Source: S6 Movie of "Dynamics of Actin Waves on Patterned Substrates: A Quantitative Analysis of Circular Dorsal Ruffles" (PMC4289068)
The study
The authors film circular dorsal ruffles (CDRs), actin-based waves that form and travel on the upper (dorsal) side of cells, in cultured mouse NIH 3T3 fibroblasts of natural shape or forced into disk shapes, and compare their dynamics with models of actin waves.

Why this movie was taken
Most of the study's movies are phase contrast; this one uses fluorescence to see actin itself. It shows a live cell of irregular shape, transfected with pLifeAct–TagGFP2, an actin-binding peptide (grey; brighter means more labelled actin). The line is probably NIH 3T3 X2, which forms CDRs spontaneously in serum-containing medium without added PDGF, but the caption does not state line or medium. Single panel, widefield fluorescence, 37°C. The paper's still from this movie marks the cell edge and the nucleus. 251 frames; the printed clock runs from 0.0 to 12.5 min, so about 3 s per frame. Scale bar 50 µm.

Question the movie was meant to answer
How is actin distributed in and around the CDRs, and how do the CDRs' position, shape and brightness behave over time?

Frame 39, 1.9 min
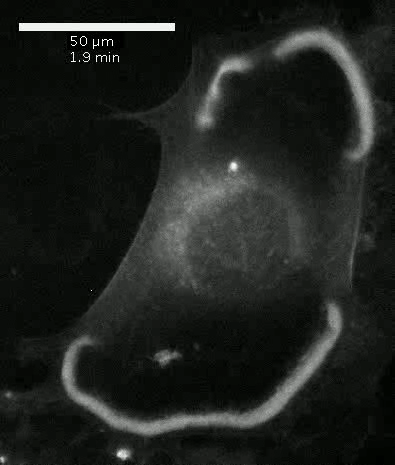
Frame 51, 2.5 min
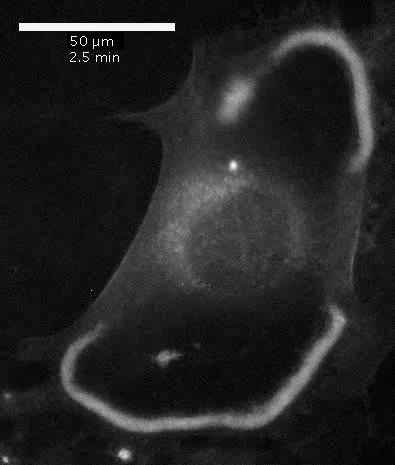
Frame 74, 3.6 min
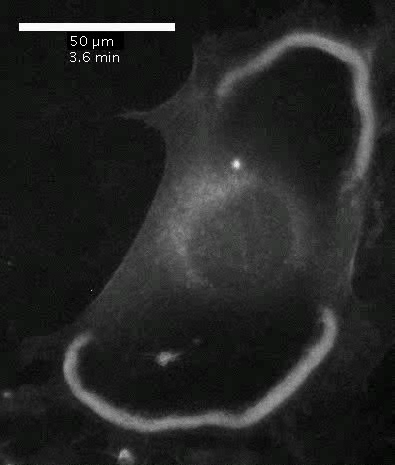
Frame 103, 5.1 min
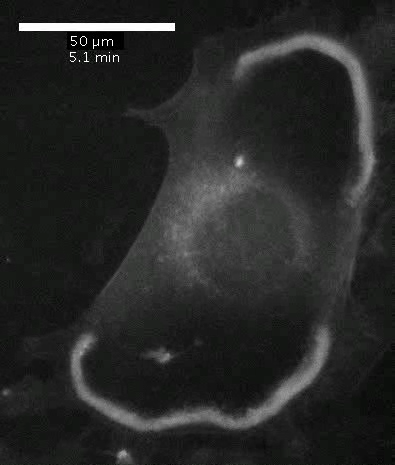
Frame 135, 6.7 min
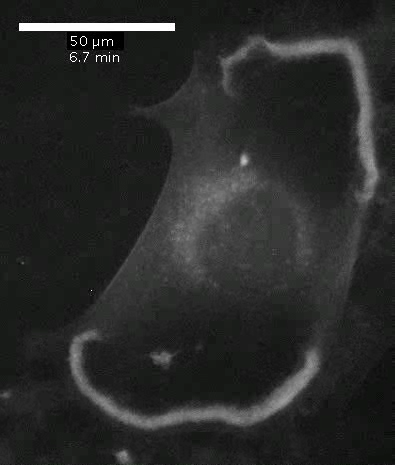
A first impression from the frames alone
The upper ruffle fails twice at almost the same place, with nearly the same geometry, about 10 min apart. Frames 36-43 show a thin straight arm that kinks, separates from the arch and moves inward. Frames 243-251 show the same sequence: thin straight arm, then a kink, then a dim gap beside the arch end. By eye the gap lies within a few micrometres of the first one. A third thinning (frames 186-201) falls close by. Between failures the ridge was lost, regrown and reshaped, so an unchanged ridge is not simply reopening. Inference: a fixed feature of the cell (margin shape, local thickness, adhesions, a membrane-cortex link) may set a weak site, so failure may not be random along the ridge. The notes list the breaks but not their shared site.

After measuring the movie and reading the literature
Two ruffle breaks begin at nearly one place
In one mouse fibroblast, two breaks in an actin ruffle ten minutes apart began 2 to 4 micrometres from each other, but other dimmings on the same unsteady side are spread widely enough that this closeness could be chance and does not show a fixed weak point.

What is missing comes first. This is one cell with two ruffles. No channel shows adhesions, height or membrane links, and the only other movie that divides twice (S4) could not be measured. The cause of the breaks is untested.

Circular dorsal ruffles are actin ridges on a fibroblast's upper surface. Two large ones have stalled here near the cell edge. The first reader saw the upper ruffle break twice at almost one place and proposed a weak site.

Both breaks are real. In frames 29-67 the ridge between left arm and arch falls to 0.17 of its neighbours, in frames 241-251 to 0.33. Their onsets are 2.1-2.3 µm apart in the image, about 4.2 µm relative to the moving nucleus. A shallow dimming at frames 142-148 falls there too. The ridge re-formed in between.

But only 2 of 3 deep breaks share the place: the third lies 8-9 µm off, and nine left-side episodes span up to 24 µm. On a 30 µm unstable stretch, two random breaks fall within 2.1 µm 14% of the time and within 4.2 µm 26%; three of nine within 3.2 µm is common. Against the whole ridge the closeness is rarer, 3-9%, but the pair was chosen after looking. The sequence also differs: the first gap fades in place, the last moves inward as it fades.

The left arm as a whole is unsteady while the crest is steady. This does not generalise: the lower ruffle breaks in its middle and its flanks hold, and its one gap stays near the same angle from about frame 155 to 243. An inward dent accompanies 3 of 3 gaps measured, and deepens before the lower one fades, but the upper site was also dented at frames 222-225 without breaking. Shape is therefore a serious rival to chance; a hidden fixed feature is possible, and nothing visible marks one.

In other movies, S11 shows one flank decaying, S4 and S9 divide, and S3 shows no such repeat: 0 of 4 repeat at one point.

The source paper already describes stalled ruffles fluctuating around a fixed position and one-sided decay (Fig. 4). Its figure from this movie is a single still. The nearest other paper opened, PMC5481797, describes pinned, oscillating fronts and break-up. What is left as new is the measured break positions in one cell, and these neither establish nor exclude a fixed site.

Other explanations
1. Ruffle shape: breaks form where the ridge dents inward between lobes (about 25%). For: a dent is present in 3 of 3 gaps measured. First upper break, from frame 1 (28 against about 31 µm each side); last upper break, as it fades; lower break, where the dent deepens from y 419 to 412 px by frame 141, before the main fading at 151-181. Against: the same place was dented at frames 222-225 (28.2-28.5 against 31-34 µm) with brightness 1.04-1.05 and did not break there. The third deep break was not tested. Margin shape could set the dent.
2. Fixed local weak site, from thickness, adhesion or membrane-cortex link (about 15%). For: 2.1-4.2 µm separation and the shallow dimming at 142-148. Against: third deep break 8-9 µm away; no fixed structure seen at high gain. Untested: no marker, no longer film.
3. Imaging artefact (<5%). Background rises 0 to 40 and ridge contrast falls 206 to 71, but every ratio is within one frame and other ridge parts stay bright. Stage drift excluded by central debris. A fold leaning or rising out of focus could add to thinning; untested.

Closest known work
PMC4289068 (source, opened): stalled CDRs oscillating near the edge, one-sided decay, division, dependence on cell shape. Does not map where a ridge breaks.
PMC5481797 (Bernitt 2017, nearest other paper, opened): pinned CDR fronts oscillate at the cell boundary; wave instability causes break-up. Same behaviour. Left as new: only the break positions measured in this one cell.
PMC8479871 (Hörning 2021, passages opened): membrane curvature pins PIP3 waves in Dictyostelium. Shares the idea that geometry fixes where waves behave specially; different cell and signal, no ruffle breaks in the passages read.
PMC3080874 (Peleg 2011, not opened, abstract opening only): curved activators drive CDR waves; the source paper says its movie shows local wavefront instabilities, which I did not check.

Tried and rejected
Flanks fail and crests hold: true in the upper ruffle, reversed in the lower, dropped as a rule. Regular local period: autocorrelation peaks mostly 0.1-0.3 at inconsistent lags. Dimming at 301°, frames 144-153: caused by my radius limit, gone when extended. Lower-ruffle ratios in a check hit the radius floor in late frames; remeasured from a higher centre (0.15-0.21, frames 180-215), so the detector does find a gap that can be seen. Nuclear phase correlation superseded by feature tracking. Nucleus-centred kymograph of S4 failed because tracking jumped.

